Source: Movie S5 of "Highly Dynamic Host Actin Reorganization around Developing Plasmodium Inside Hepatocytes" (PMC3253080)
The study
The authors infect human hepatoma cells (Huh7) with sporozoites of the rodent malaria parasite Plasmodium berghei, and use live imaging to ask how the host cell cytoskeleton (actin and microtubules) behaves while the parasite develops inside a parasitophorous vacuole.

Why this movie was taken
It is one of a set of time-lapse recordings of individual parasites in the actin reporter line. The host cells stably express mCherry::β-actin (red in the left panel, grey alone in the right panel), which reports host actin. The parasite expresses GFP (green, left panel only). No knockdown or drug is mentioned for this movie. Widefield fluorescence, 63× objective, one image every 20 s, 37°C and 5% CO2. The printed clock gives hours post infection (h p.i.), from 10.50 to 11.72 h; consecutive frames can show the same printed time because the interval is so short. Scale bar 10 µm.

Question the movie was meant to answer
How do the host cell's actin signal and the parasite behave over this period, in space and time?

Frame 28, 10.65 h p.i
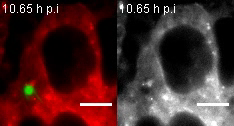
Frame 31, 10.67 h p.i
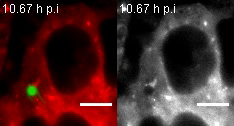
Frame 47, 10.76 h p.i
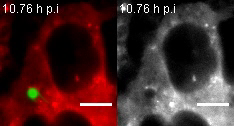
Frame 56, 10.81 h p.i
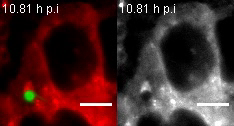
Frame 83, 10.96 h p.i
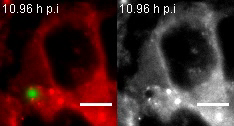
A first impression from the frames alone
The rounded parasite makes an out-and-back excursion of about 4 µm while actin changes sides. Seen: the parasite moves away from the upper cytoplasm while bursts sit on its upper margin (about 10.63-10.87 h). It later moves back, and actin gathers on the lower margin during part of that return (11.29-11.35 h is the clearest step). The nucleus shares little of this. Some drift occurs with little visible actin (10.71-10.76 h and 10.97-11.00 h). A rounded trophozoite is not expected to glide. Inference: asymmetric host actin may push the vacuole, or microtubule motors or cytoplasmic flow may move it while actin marks the rear.

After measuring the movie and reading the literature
Malaria parasite swings out and back on tail
In one infected liver-type cell (1 of 1 parasite in this movie, not repeated in the others), a rounded malaria parasite moved about 4 µm out and came back to its start, pivoting about the nearly still tip of a thin green tail, and the host actin changed sides only about 3 to 4 minutes after the parasite had turned back.

What cannot be tested comes first: this is one parasite in one cell, without inhibitors or a marker for microtubules or the tail. The motion is seen; its cause is not.

About ten and a half hours after invasion the rounded parasite would not be expected to glide, yet it makes a real excursion. Measured against the nucleus, its edges and dark neighbouring bodies, it moves about 4 µm between frames 22 and 72, and by frame 112 is within about 0.3 µm of its start. A separate registration gives 3.9 µm. Focus softens during the return, but that cannot make a lateral loop of this size.

On the way out host actin caps the trailing side, first at frame 24 and strongly from frame 48. The first cap grows with the first step, so a push is plausible. But frames 37-48 move just as fast with little actin, frames 127-133 move toward the actin, and two nearby puncta share part of the outward leg.

The return does not fit a push. The parasite turns at frame 72 with the upper cap still present. Actin changes side only at frames 82-84 in all 25 combinations of measure and reference, when 30-54% of the return is done. The return decays over about 6 min, and strong lower actin afterwards gives no lasting shift. Two bright puncta do not return with the parasite, which argues against bulk flow on that leg.

The first reader overlooked a thin green process about 5.7 µm from parasite centre to tip. While the parasite moves 5 µm, the tip stays within 1.2 µm in y and 2.1 µm in x, and the tail turns from 51° to 6° and back to 39°. A tip fixed from the first frames predicts its angle with a correlation of 0.994, and within 5° on the return. The pivot is not rigid: the parasite approaches the original tip position, 5.8 to 4.0 µm.

I favour actin-assisted displacement restrained by this tail, but an unseen motor with a passive tail is nearly as likely. None of the five other movies opened shows a return; S4 shows displacement with trailing actin, S2 opposite timing.

The source paper already names this movie as tail-like actin and reports translocation. The return, the late actin switch and the pivoting tail are not in the text or figure read. They are a new case of a known behaviour, in one parasite.

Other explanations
1) Actin pushes both ways. Against: turn at frame 72, actin side change at frames 82-84 in 25 of 25 measure and reference combinations (not independent, one cell), with 30-54% of the return done; best correlation has movement leading actin by 10-23 frames (r 0.61-0.82 against 0.24-0.55 at zero lag). Zero-lag circular-shift p 0.10, y alone 0.08. Probability 0.1.
2) Microtubule motors or another unseen pull move the vacuole and actin gathers behind it; the tail merely follows. For: movement leads actin, some motion has little actin. No microtubule marker here; the paper saw no tubulin rearrangement around 238 parasites, which does not exclude transport. Probability 0.3.
3) Local cytoplasmic flow or deformation. For: puncta S and A shared part of the outward leg. Against: A and B stayed on the return; nucleus and dark neighbours did not follow. Sole cause of both legs 0.1; contribution to the outward leg quite possible.
4) Drift or focus artefact. Focus softens at frames 80-112 and may distort actin and tail there; it cannot make a 4 µm lateral shift relative to the nucleus. Probability 0.03.
5) Parasite's own leftover motility. Not excluded, no positive evidence. Probability 0.05.

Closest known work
Nearest, opened: PMC3253080 (source). Same movie; tail-like actin and translocation reported. Left over: the return, its timing against actin, and the pivoting tail in this one parasite.
PMC3469565 (opened in passages): contrasts slow Chlamydia actin coats with actin flashes and Arp2/3 motility of other pathogens; no out-and-back swing in the passages read.
PMC6978659 (opened in passages): P. berghei association with the apical hepatocyte domain; no such motion in the passages returned.
Not opened, openings only: PMC4518229 (motile vacuole tubules in red blood cells), PMC5438358 and PMC8236947 (liver-stage tubovesicular network, a candidate identity for the tail), PMC3891563 (tethered-filament model of actin propulsion, where the tether is actin).

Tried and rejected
Zero-lag velocity-actin correlation: y 0.38, x 0.24, not significant. Actin driving the return: contradicted by timing in 25 of 25 combinations. Drift and bulk flow as full causes: contradicted by five references and two puncta, though flow on the outward leg remains. Lag as a general rule: rejected; S4 has movement leading by about 12 frames in y and 3 in x (r 0.51, 0.38), S2 has actin first by 6-9 frames (r up to 0.67 and 0.86; 40 frames, one jump). Long tail elsewhere: none in S1 or S2, short point in S4; whether the S4 point has a still tip was not tested. S6 tracking jumped about 15 µm and was discarded. The tail dims after frame 76 as focus softens, and measured length falls from 5.7 to 4.2 µm.

